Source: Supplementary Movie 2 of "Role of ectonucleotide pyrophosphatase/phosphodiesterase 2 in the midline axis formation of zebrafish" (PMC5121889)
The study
The authors inject mRNA for enpp2 (autotaxin), the main enzyme that makes extracellular lysophosphatidic acid (LPA), into 1–4 cell zebrafish embryos and test what raised enpp2/LPA signalling does in early development.

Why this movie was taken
It is the enpp2-overexpression half of a pair of time-lapses of cell movement from the end of gastrulation into somite stages; the other film is the wild-type control. The printed label reads "H2B-GFP + enpp2": one living Tübingen-strain embryo given H2B-GFP, a histone fusion that marks nuclei (green), together with enpp2 mRNA (dose for this film not stated). What the blue shows is not stated. Single panel: a 3D view of an image stack inside a bounding box with grid and ticks; no scale bar, and the viewing side is not stated. One stack every 15 min, 34 frames; the printed clock runs from 10:00 to 18:15, apparently hours:minutes after fertilisation (filming began at tail bud, 10 hpf).

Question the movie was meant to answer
How do cells move and arrange themselves during the period of midline formation in an embryo overexpressing enpp2?

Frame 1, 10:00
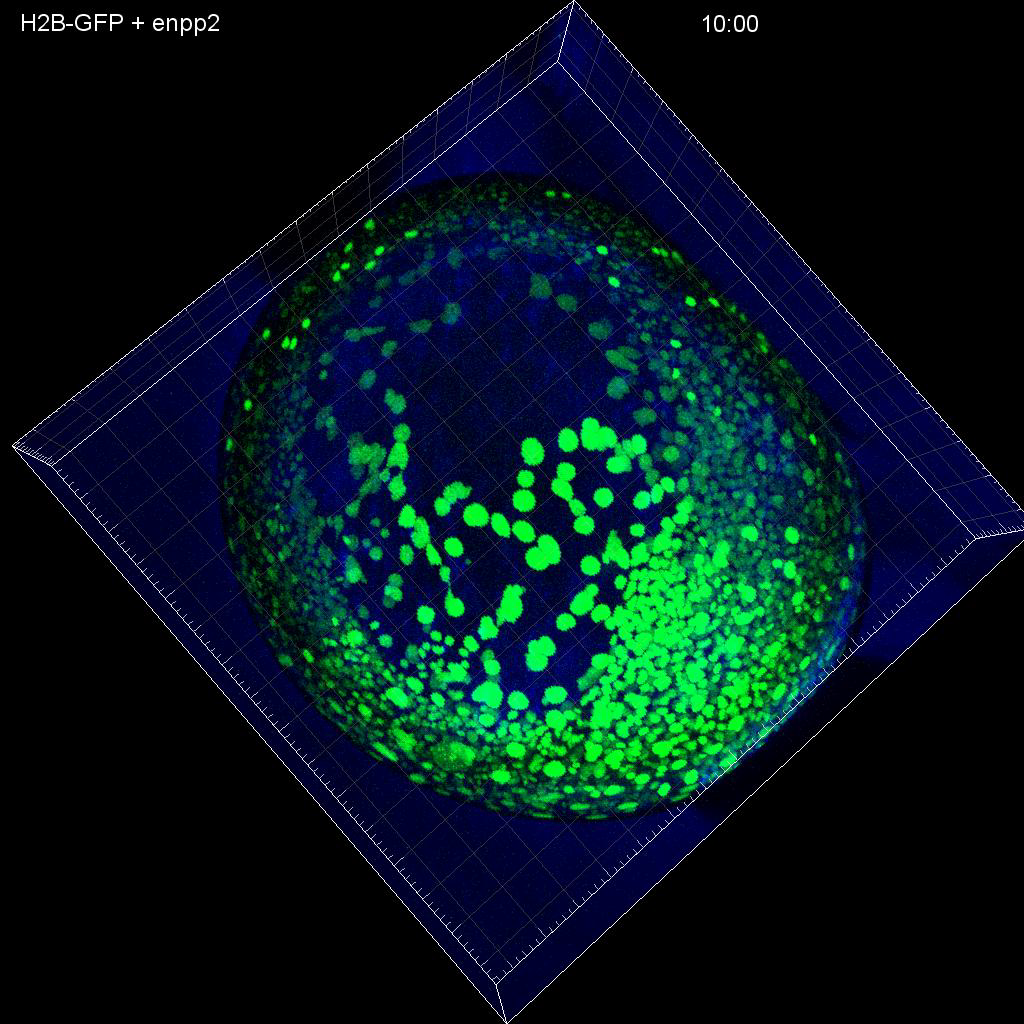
This is a zebrafish embryo at the end of gastrulation: a sheet of embryonic cells spread over a large yolk ball, covered by a thin enveloping layer and underlain by the yolk syncytial layer, whose nuclei share one cytoplasm. In normal embryos, epiboly finishes covering the yolk while convergence carries lateral cells dorsally and mediolateral intercalation lengthens the axis, building notochord, neural plate and flanking somite mesoderm along one midline. Enpp2 is secreted and makes LPA outside cells; LPA acts through G-protein-coupled receptors that can alter Rho activity, adhesion and motility. Excess enpp2 could therefore disturb how cells spread or converge, and the movie follows that process through nuclear positions.

At 10:00, H2B-GFP shows small, closely packed nuclei ringing a large sparse region, about 30% of the embryo's outline, whose centre has almost no nuclei. The ring is complete, though much dimmer on one side, so the region is probably the vegetal yolk that embryonic cells have not yet covered. The wild-type film shows a similar ringed opening at this time, about 20% of its outline. Untreated embryos elsewhere had finished epiboly by 10 hours (PMC3008747), so both films may run behind the standard timetable.

The much larger, widely spaced nuclei inside the opening are enveloping or yolk syncytial nuclei. No notochord or midline can be identified. Brightness differs strongly between regions, perhaps from uneven mRNA inheritance or depth, so the brightest flank is not necessarily the most crowded.

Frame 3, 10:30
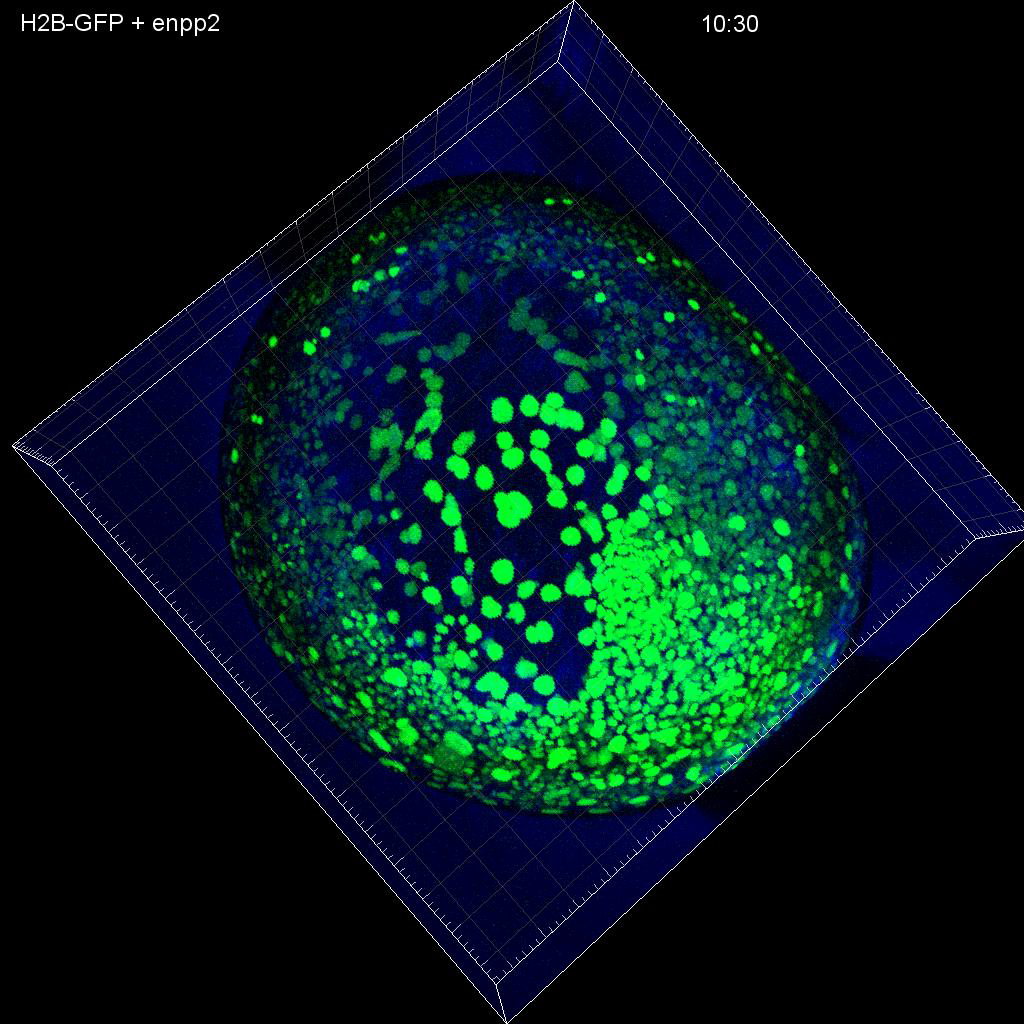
The embryo is still moving tissue over its yolk, and the sparse opening is filling from its edges. The large nuclei advance into the nucleus-free patch in both 15-minute steps, while fainter nuclei opposite and bright small nuclei nearer the rim also shift toward it. Inward movement from all round the opening cannot be explained by simple rotation of the embryo, and fits late closure over the vegetal yolk, with the surface and yolk layers running ahead of the embryonic cells.

The brightly labelled flank extends into the opening, and its small nuclei form a denser, straighter front, as expected if embryonic cells move as a cohesive sheet. The opening narrows by about a sixth but hardly shortens, and loses only about a fifth of its area. The wild-type opening shrinks in both directions and loses more than half in the same half hour. Closure therefore continues with excess enpp2, but more slowly and less evenly than in that one control embryo.

Several large nuclei keep their neighbours as they move. An intact enveloping epithelium would do this, and so would shared transport in the yolk syncytium. No separate notochord or somite rows are visible.

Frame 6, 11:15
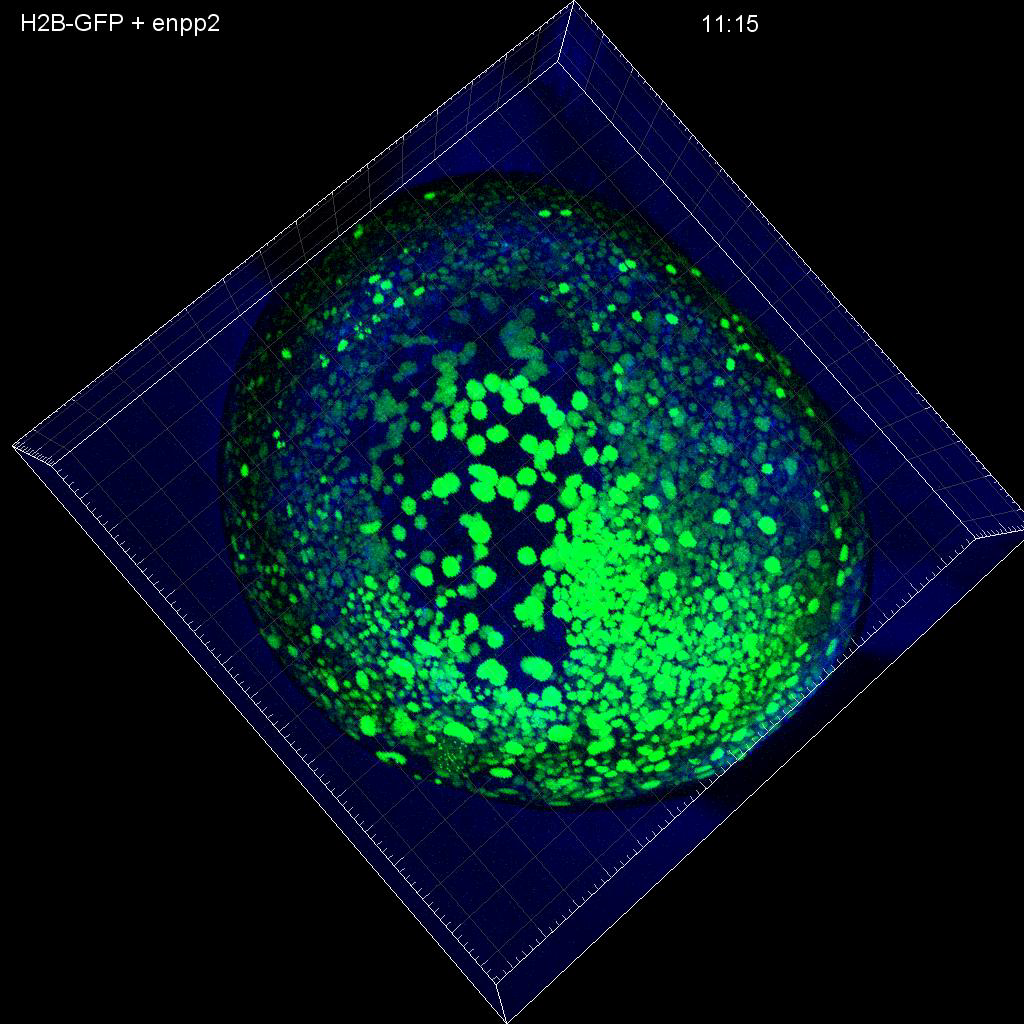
The embryo is still closing its tissue over the yolk, and the opening is now being narrowed mainly from its two long sides. The dense sheet of small nuclei advances steadily, while dimmer small nuclei opposite move toward it. Large nuclei on the two sides also shift toward each other, which argues further against simple embryo rotation. Since 10:30 the opening has lost about a fifth of its width but only about a twentieth of its length, so it closes like a slit.

A complete ring of small nuclei still surrounds it, so this is probably vegetal closure in which the flanks converge while the ends lag. The wild-type opening is also longer than wide by now, but has contracted along both directions to about 2% of the embryo's outline. Here it still occupies about 13%. The delay is clear between these two embryos, although one pair cannot show that enpp2 caused it.

Small nuclei stay most tightly packed just behind the advancing front, as if cells move collectively and accumulate there. The large nuclei gather into tighter clumps without obvious division; overlapping layers, multinucleate enveloping cells or clustered yolk syncytial nuclei could all look like this. No notochord or somite rows can be recognised.

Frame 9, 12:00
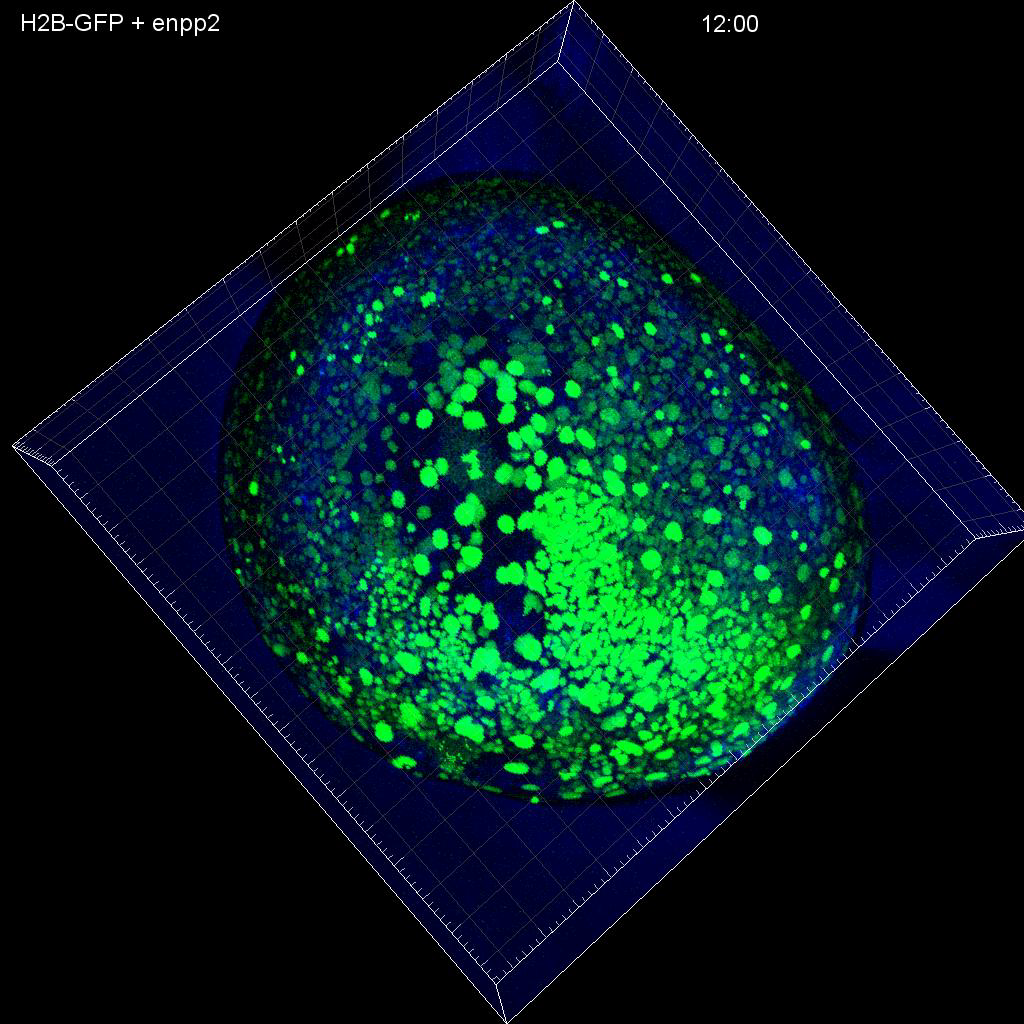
The embryo keeps converging. The packed sheet of small nuclei moves farther into the opening as a coherent front, while small nuclei opposite edge inward more slowly, so the gap narrows again to about 6% of the embryo's outline. The wild-type opening is almost sealed at this time. A clump of large nuclei just ahead of the front comes apart: its bright pair glides on with the tissue while a dimmer nucleus is left behind. Probably these lay in two overlapping layers, a moving enveloping cell above a slower yolk syncytial nucleus.

By 12:00 two touching large nuclei in the opening have given way to one compact, irregular chromatin figure within a faint, bounded halo several nuclei across. It is probably a wide, perhaps binucleate, cell entering mitosis: the nuclear envelopes break down, chromosomes keep their H2B-GFP, and unbound H2B-GFP fills the cytoplasm. Yolk syncytial nuclei normally stop dividing before gastrulation, and their shared cytoplasm should not confine such a halo, so this is more likely an enveloping-layer cell. In rab25 mutants, failed cytokinesis makes large multinucleate enveloping cells that keep dividing (PMC8034978). A dying cell remains possible.

The large nuclei are therefore probably a mixture of two layers. No notochord or somite rows are recognisable yet.

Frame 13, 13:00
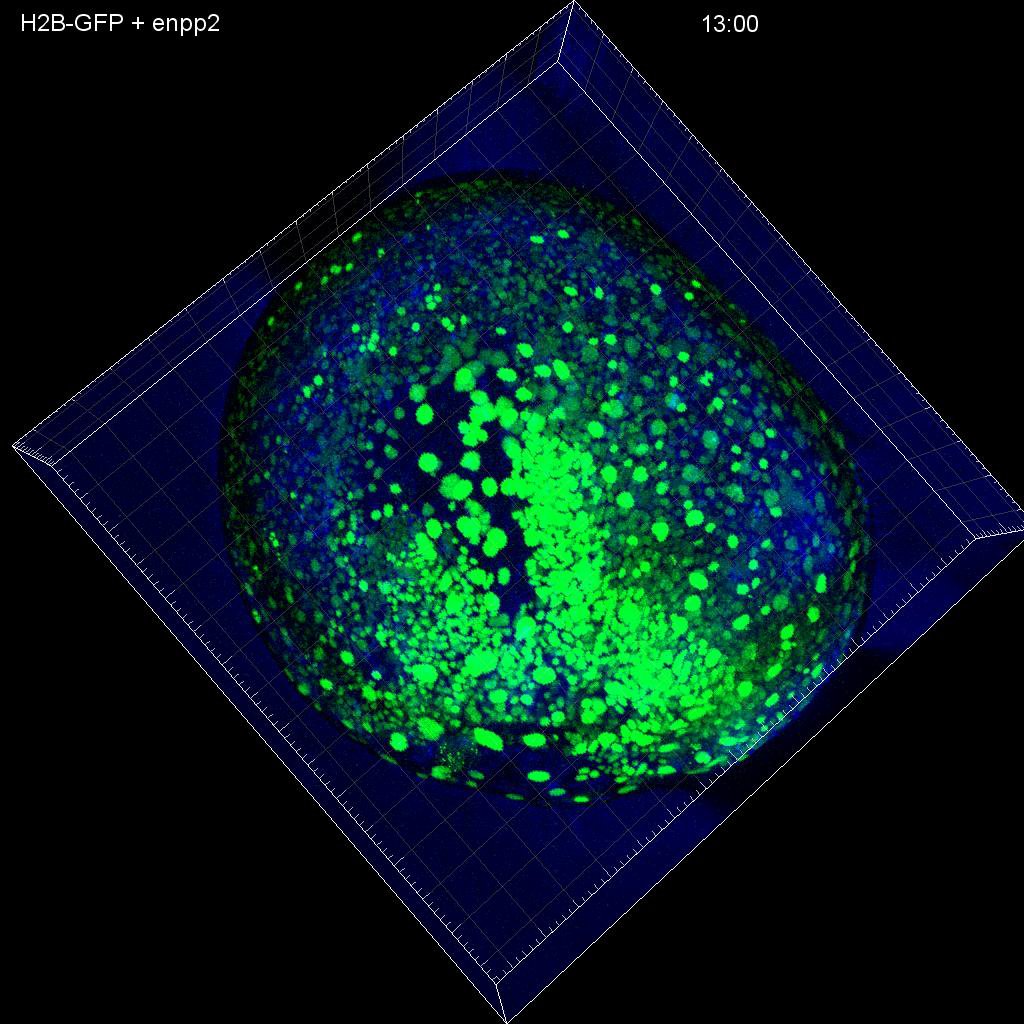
The embryo's packed tissue is now lengthening as well as moving inward, which is what convergence and extension should produce. Over the hour, the broad wedge of brightly labelled small nuclei becomes a narrower, straight-edged band whose tip reaches farther along the gap, while its rear side clears. Mediolateral intercalation is the likely cause, although exchanges between individual neighbours cannot be followed here.

The opposing small cells also pack together and close most of the remaining distance. The two populations meet at one end of the gap, leaving a slit wider at the other. They are probably two sides of an axis not yet joined over the yolk, although neither can be identified as notochord or somite tissue. In the wild-type film the opening has sealed by 12:30, leaving one continuous sheet, so an open slit is not normal timing for that pair.

Small nuclei withdraw from the embryo's edge while large nuclei there shift little, supporting a separate, probably enveloping, surface layer. In the suspected mitotic cell, chromatin lies in at least three separate masses at 12:15 and the halo is gone by 12:30, leaving a cluster of lobed bodies. This fits a multipolar division with envelopes reforming around unequal chromatin masses; whether the cytoplasm divided cannot be seen.

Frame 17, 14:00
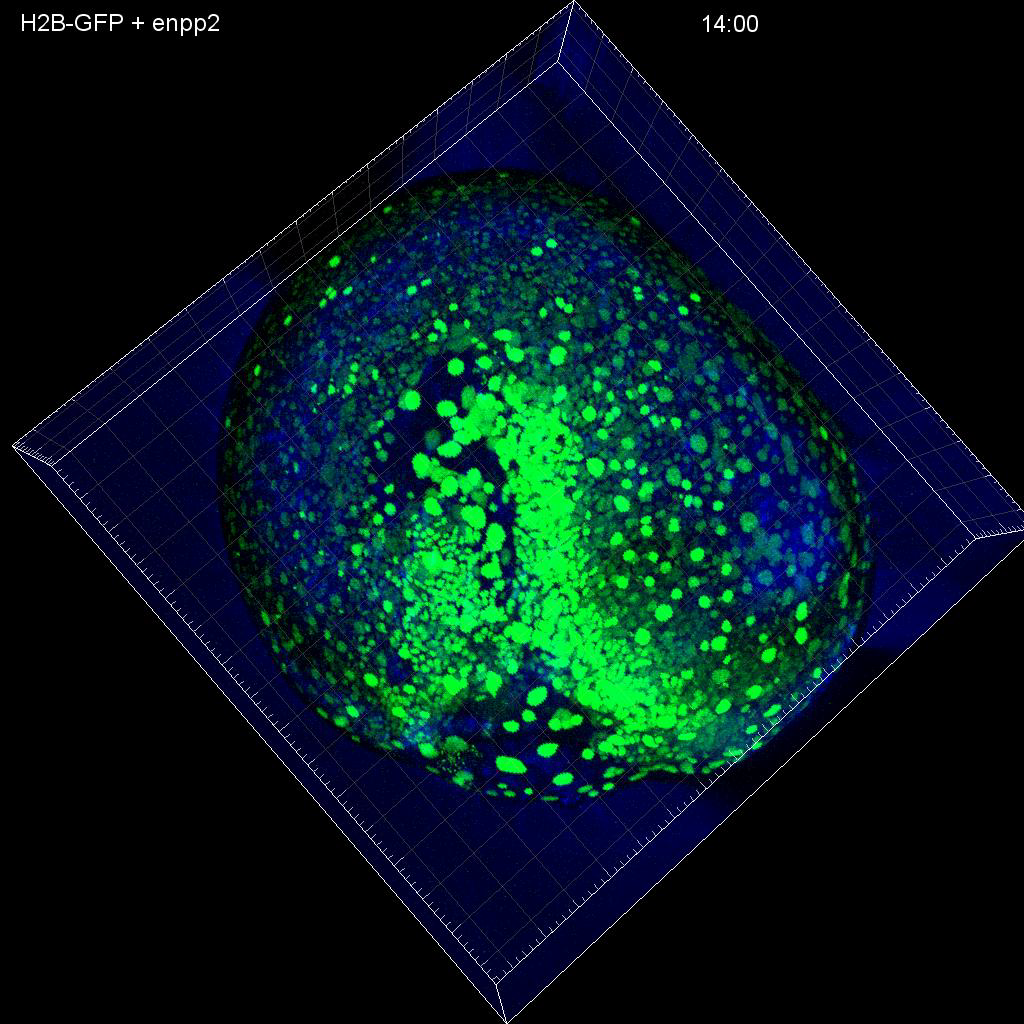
The embryo keeps converging and extending its tissue: over this hour the packed band becomes slimmer and straighter, and its tip advances along the gap until it reaches a clump of large nuclei. The opposing small cells also draw into a tighter mass, and large nuclei line up in the thin slit left between them. Cells on both sides are probably still intercalating, but the slit has not zipped shut; the two populations join only at a narrow waist.

Beyond that waist, small cells progressively vacate the space that they filled at 13:00 near the embryo's edge, leaving a wedge of sparse large nuclei between two diverging arms. Tissue drawn toward each arm would produce this, and loss of H2B-GFP is unlikely since nearby nuclei stay bright. The wild-type embryo at this time is one continuous sheet with neither slit nor wedge, so this embryo's axis tissue is probably split around uncovered yolk. The films' viewing angles may differ, and one embryo cannot show that enpp2 is the cause.

A speckled cluster beside the wedge persists all hour, probably fragmented chromatin of a dying cell or a failed nucleus.

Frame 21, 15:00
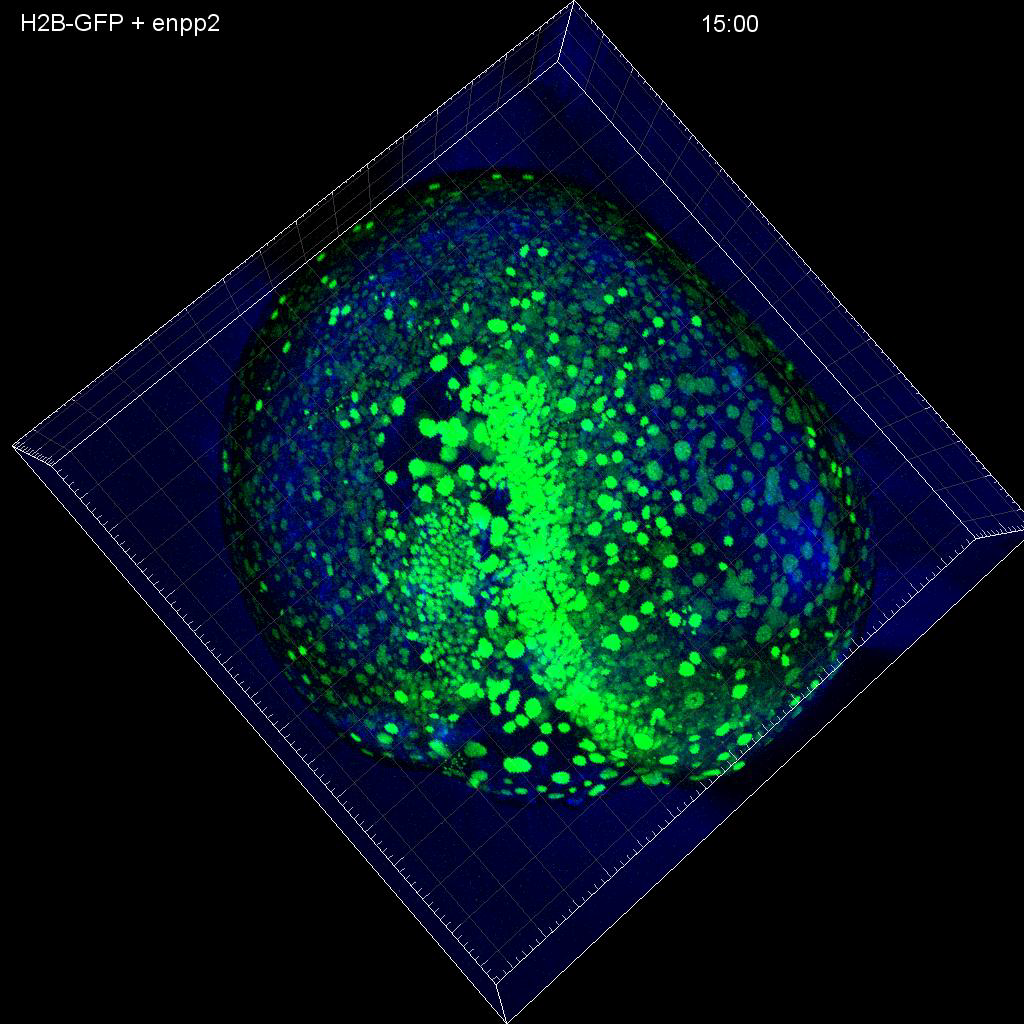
The embryo's converging tissue is now condensing into a slim, almost continuous rod. Over the hour the main band narrows, most clearly in the arm toward the embryo's edge, and shifts toward the opposing mass while small nuclei thin out behind it. Continued mediolateral packing would explain this.

Beside the band the slit fills as dim small nuclei and large nuclei occupy the space between the two populations. The open pocket at its far end, where only large nuclei lie, hardly shrinks and keeps about 2% of the embryo's outline, so closure has nearly stalled there. The old waist near the wedge loosens, and large nuclei gather there. The junction has therefore moved along the axis rather than sealed, and the two arms stay apart. A short, dark cleft opens lengthwise within the band by 14:30 and persists. It could be a tissue boundary or midline furrow, but nuclei alone cannot identify it.

On the cleared flank, dim, elongated large nuclei stand out from bright, rounder ones. The irregular ones are probably yolk syncytial nuclei, which supports the two-layer mixture. Similar irregular nuclei appear on the cleared flank of the wild-type embryo, so they are not a sign of excess enpp2. No somite rows are recognisable.

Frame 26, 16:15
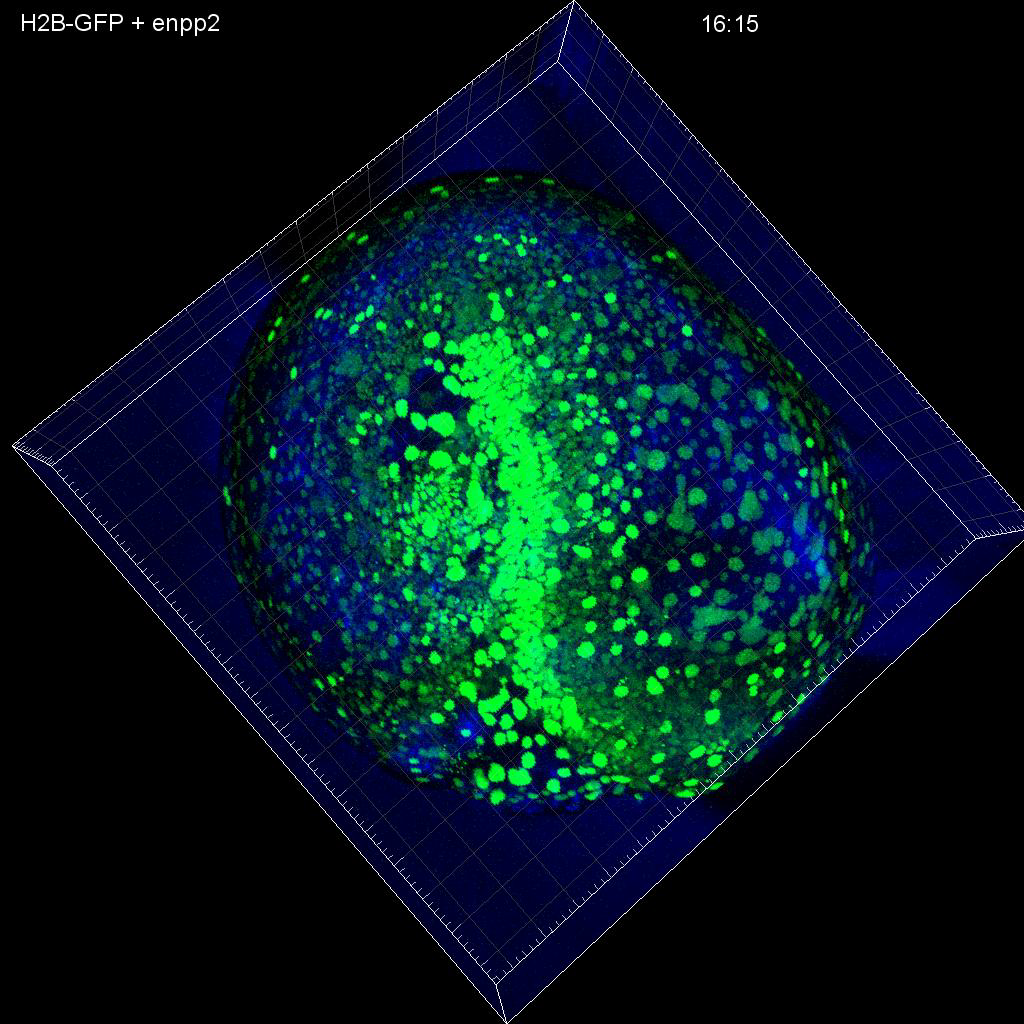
The embryo's main band is straightening into a single slim rod. Its outer arm, which slanted away from the opposing cells at 15:00, swings inward, mostly by 15:45, and narrows the wedge of large nuclei. The other end reaches farther along the old gap and bends toward the opposing side. Continued convergence and extension probably drives this, with the band moving as a unit. The open pocket shrinks by more than half, to under 1% of the embryo's outline. The cleft inside the band is no longer visible, so it was probably a transient gap rather than a lasting boundary.

The opposing cells show no matching bright rod. Their brighter mass shrinks to a compact cluster beside the band and its outer part becomes sparse and dim, perhaps as cells join the band or move deeper. Dim small nuclei still cover that whole side, so part of the imbalance may reflect uneven H2B-GFP inheritance rather than missing tissue. Two unequal halves of one axis therefore remain possible.

On the cleared flank, small nuclei thin further, leaving dim, irregular, probably yolk syncytial nuclei exposed. No somite rows are recognisable, but none can be resolved in the wild-type film either. That embryo already has a broad axis whose ends bulge from the yolk; this one shows no clear bulge.

